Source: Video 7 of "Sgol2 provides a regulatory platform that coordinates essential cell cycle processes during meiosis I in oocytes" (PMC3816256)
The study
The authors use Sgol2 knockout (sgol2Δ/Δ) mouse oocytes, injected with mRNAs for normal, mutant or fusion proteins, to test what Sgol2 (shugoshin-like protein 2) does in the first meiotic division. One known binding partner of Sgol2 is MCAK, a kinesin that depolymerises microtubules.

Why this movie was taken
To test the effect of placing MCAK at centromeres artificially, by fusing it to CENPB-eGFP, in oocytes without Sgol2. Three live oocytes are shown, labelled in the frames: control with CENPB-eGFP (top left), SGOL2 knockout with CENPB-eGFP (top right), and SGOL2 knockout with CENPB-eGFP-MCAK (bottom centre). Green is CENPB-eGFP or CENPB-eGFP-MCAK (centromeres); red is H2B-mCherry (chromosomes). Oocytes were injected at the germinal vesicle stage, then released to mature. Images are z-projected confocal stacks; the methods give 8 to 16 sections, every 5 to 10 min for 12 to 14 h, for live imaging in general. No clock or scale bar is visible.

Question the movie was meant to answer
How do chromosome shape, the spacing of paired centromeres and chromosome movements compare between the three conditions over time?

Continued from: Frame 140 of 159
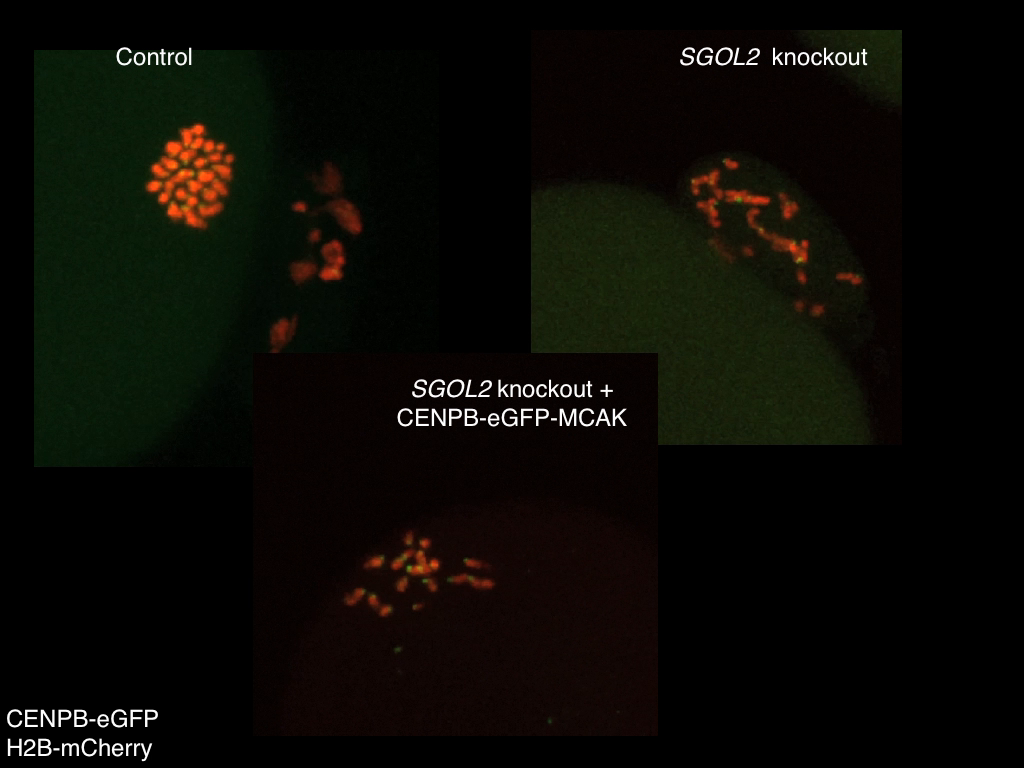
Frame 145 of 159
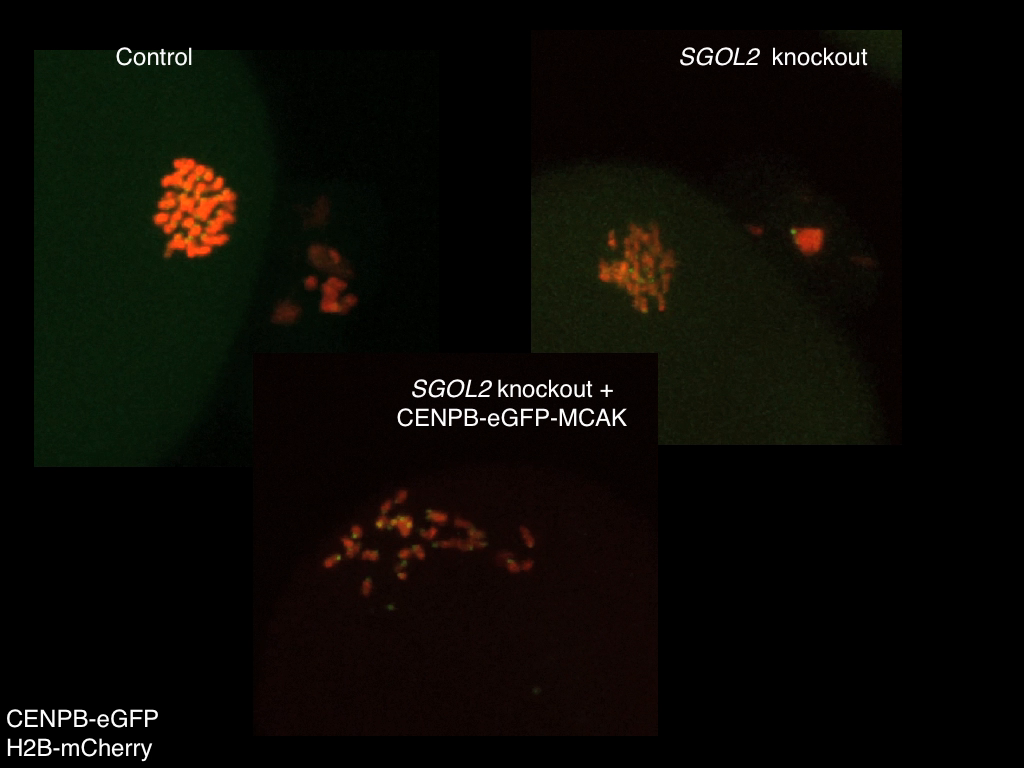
The plain knockout's kept chromosomes are still gathered in a meiosis II-like group. A few come back into view first, then the whole set appears, confirming that their long absence was a change in imaged depth. They are narrow, crowded rods, many roughly parallel, with fine foci among them. Spindle microtubules are thus probably still holding them together, although individual chromatids and sister pairs cannot be told apart. The polar body's spread chains are abruptly replaced by one dense clump with a focus at its edge, more likely because a different depth is in view than because the chromatin collapsed.

In the oocyte with tethered MCAK, more short rods reappear, as expected if some had left the imaged depth. They lie in a broken arc beneath the cortex, with a few set apart at one end, still forming no plate.

The control's dyads stay in one tight array, shifting together without separating, consistent with continued meiosis II arrest. Its polar body chromatin remains in rounded clumps.

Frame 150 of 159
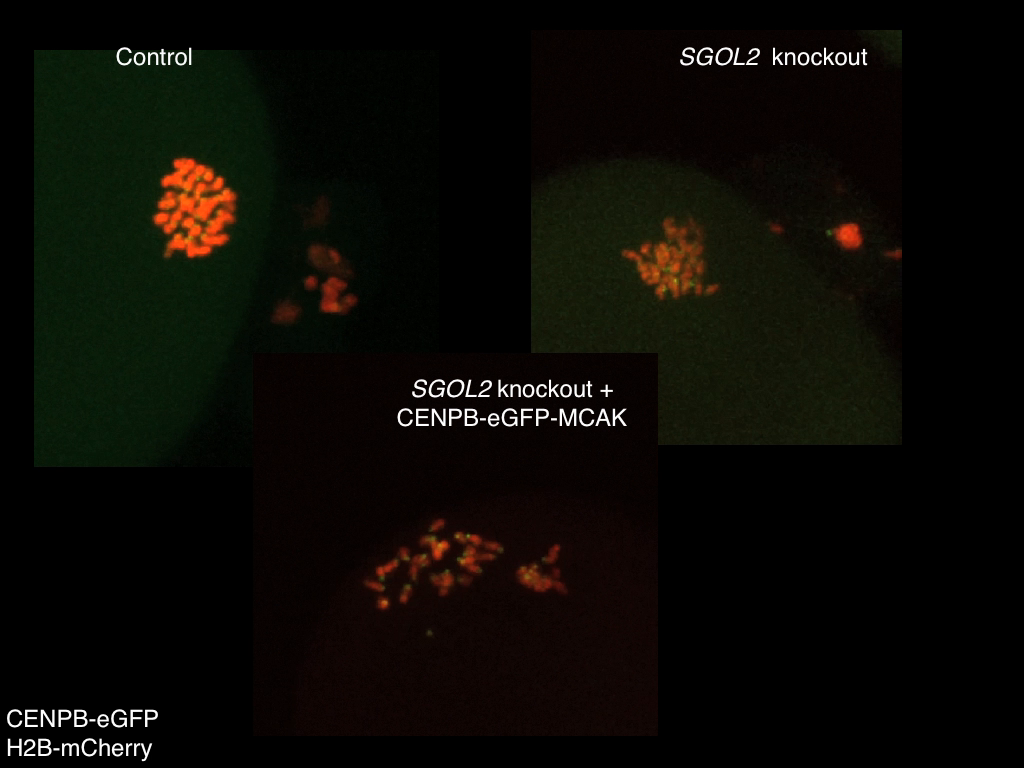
In the oocyte with tethered MCAK, the short chromosomes regroup again without forming a meiosis II plate. The arc first connects loosely to its few outlying rods, then a gap opens as the outliers become a denser cluster with more bodies, several foci close together and some rods projecting outward. Microtubules may be gathering these centromeres toward a local pole, though a change of depth could add bodies too. The cortex over them is still one smooth curve, with no polar body in view.

The plain knockout's kept chromosomes stay together but lose their parallel order. The group loosens, then re-forms with single rods jutting from its edges, suggesting a spindle that still holds them but cannot align them stably, as expected of unpaired chromatids. In its polar body, scattered pieces briefly appear around the persistent dense clump, so the chromatin had not all collapsed into it.

The control image is identical throughout this interval, so its recording has probably ended and been held; it adds no further evidence for arrest.

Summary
In meiosis I, opposed microtubule pulling stretches and aligns bivalents until separase, known from other work, cuts arm cohesin. No clock is shown. Each image is held for two or three frames and the first and last for longer, so the 159 frames hold about 60 time points; the oocytes may not be time-matched.

The control's bivalents stayed grouped and parted at 32–35, with a polar body separated by 47. Its retained chromosomes became a tight meiosis II array (59–145) that never visibly separated; its recording then stopped.

The plain knockout's bivalents formed an aligned stack of very long rods, divided between 73 and 76, and made a polar body. Its retained chromosomes dispersed into many small bodies (100) that stayed gathered. They are probably single chromatids, as other work finds in these oocytes (PMC5457479), but they were no more numerous than the control's bodies.

With CENPB-eGFP-MCAK, bivalents stayed short, scattered and mobile around a faintly marked spindle, with a transient row of bioriented ones (47–56). Anaphase began at 64–66 without a visible plate. A polar body formed (71–97), then its outline vanished (by 102). Short rods beneath one smooth cortex kept regrouping to 150, never forming a plate.

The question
The movie answers this partly. Oocytes have similar radii in the three panels, so lengths can be compared roughly. Clear control rods (25) and bioriented rods with tethered MCAK (49) are of similar length, whereas the longest plain knockout bivalents (64) are two to three times longer, with centromeres at their outer ends. Tethered MCAK thus counteracted the stretching, in line with stretching when less MCAK is at kinetochores (PMC5457479), without restoring control behaviour: bivalents kept shifting and turning, many with both foci facing inward. That arrangement resembles the normal prometaphase belt (PMC12457643), so delay and failed biorientation are hard to separate. Control and plain knockout bivalents kept their places within the group until an abrupt anaphase. Projection foreshortens spacing, and each condition is one oocyte. Without CENPB-MCAK in normal oocytes, excess MCAK activity cannot be separated from replacement of Sgol2 function.

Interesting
1. The tethered-MCAK oocyte entered anaphase without a visible plate (64–68). The mouse oocyte checkpoint is known to respond weakly to a few misaligned bivalents (PMC3898714); here many were. The event is clear; the cause is uncertain. Imaging Mad2 and securin, with and without an Mps1 inhibitor, would test it.

2. Its polar body seemed to be taken back (97–102). Chromatin and fusion protein had lingered at the neck (76–90), so blocked abscission is plausible, but turning in depth could hide a polar body. I am moderately confident. Because these chromosomes were mainly the polar body's, their scatter cannot be compared with the plain knockout's retained array. A membrane marker with full-depth stacks, and a motor-dead MCAK fusion, would test it.

3. Compact bivalents briefly formed a parallel row pointing at a faint curved edge, probably a spindle pole, while others kept both foci inward (49–52) and one lay beyond it (40–49). Attachments may be short-lived on a bipolar spindle. I am moderately unsure, because rotation could mimic this. Imaging tubulin and pole markers, with cold-stable fibre assays, would test it.

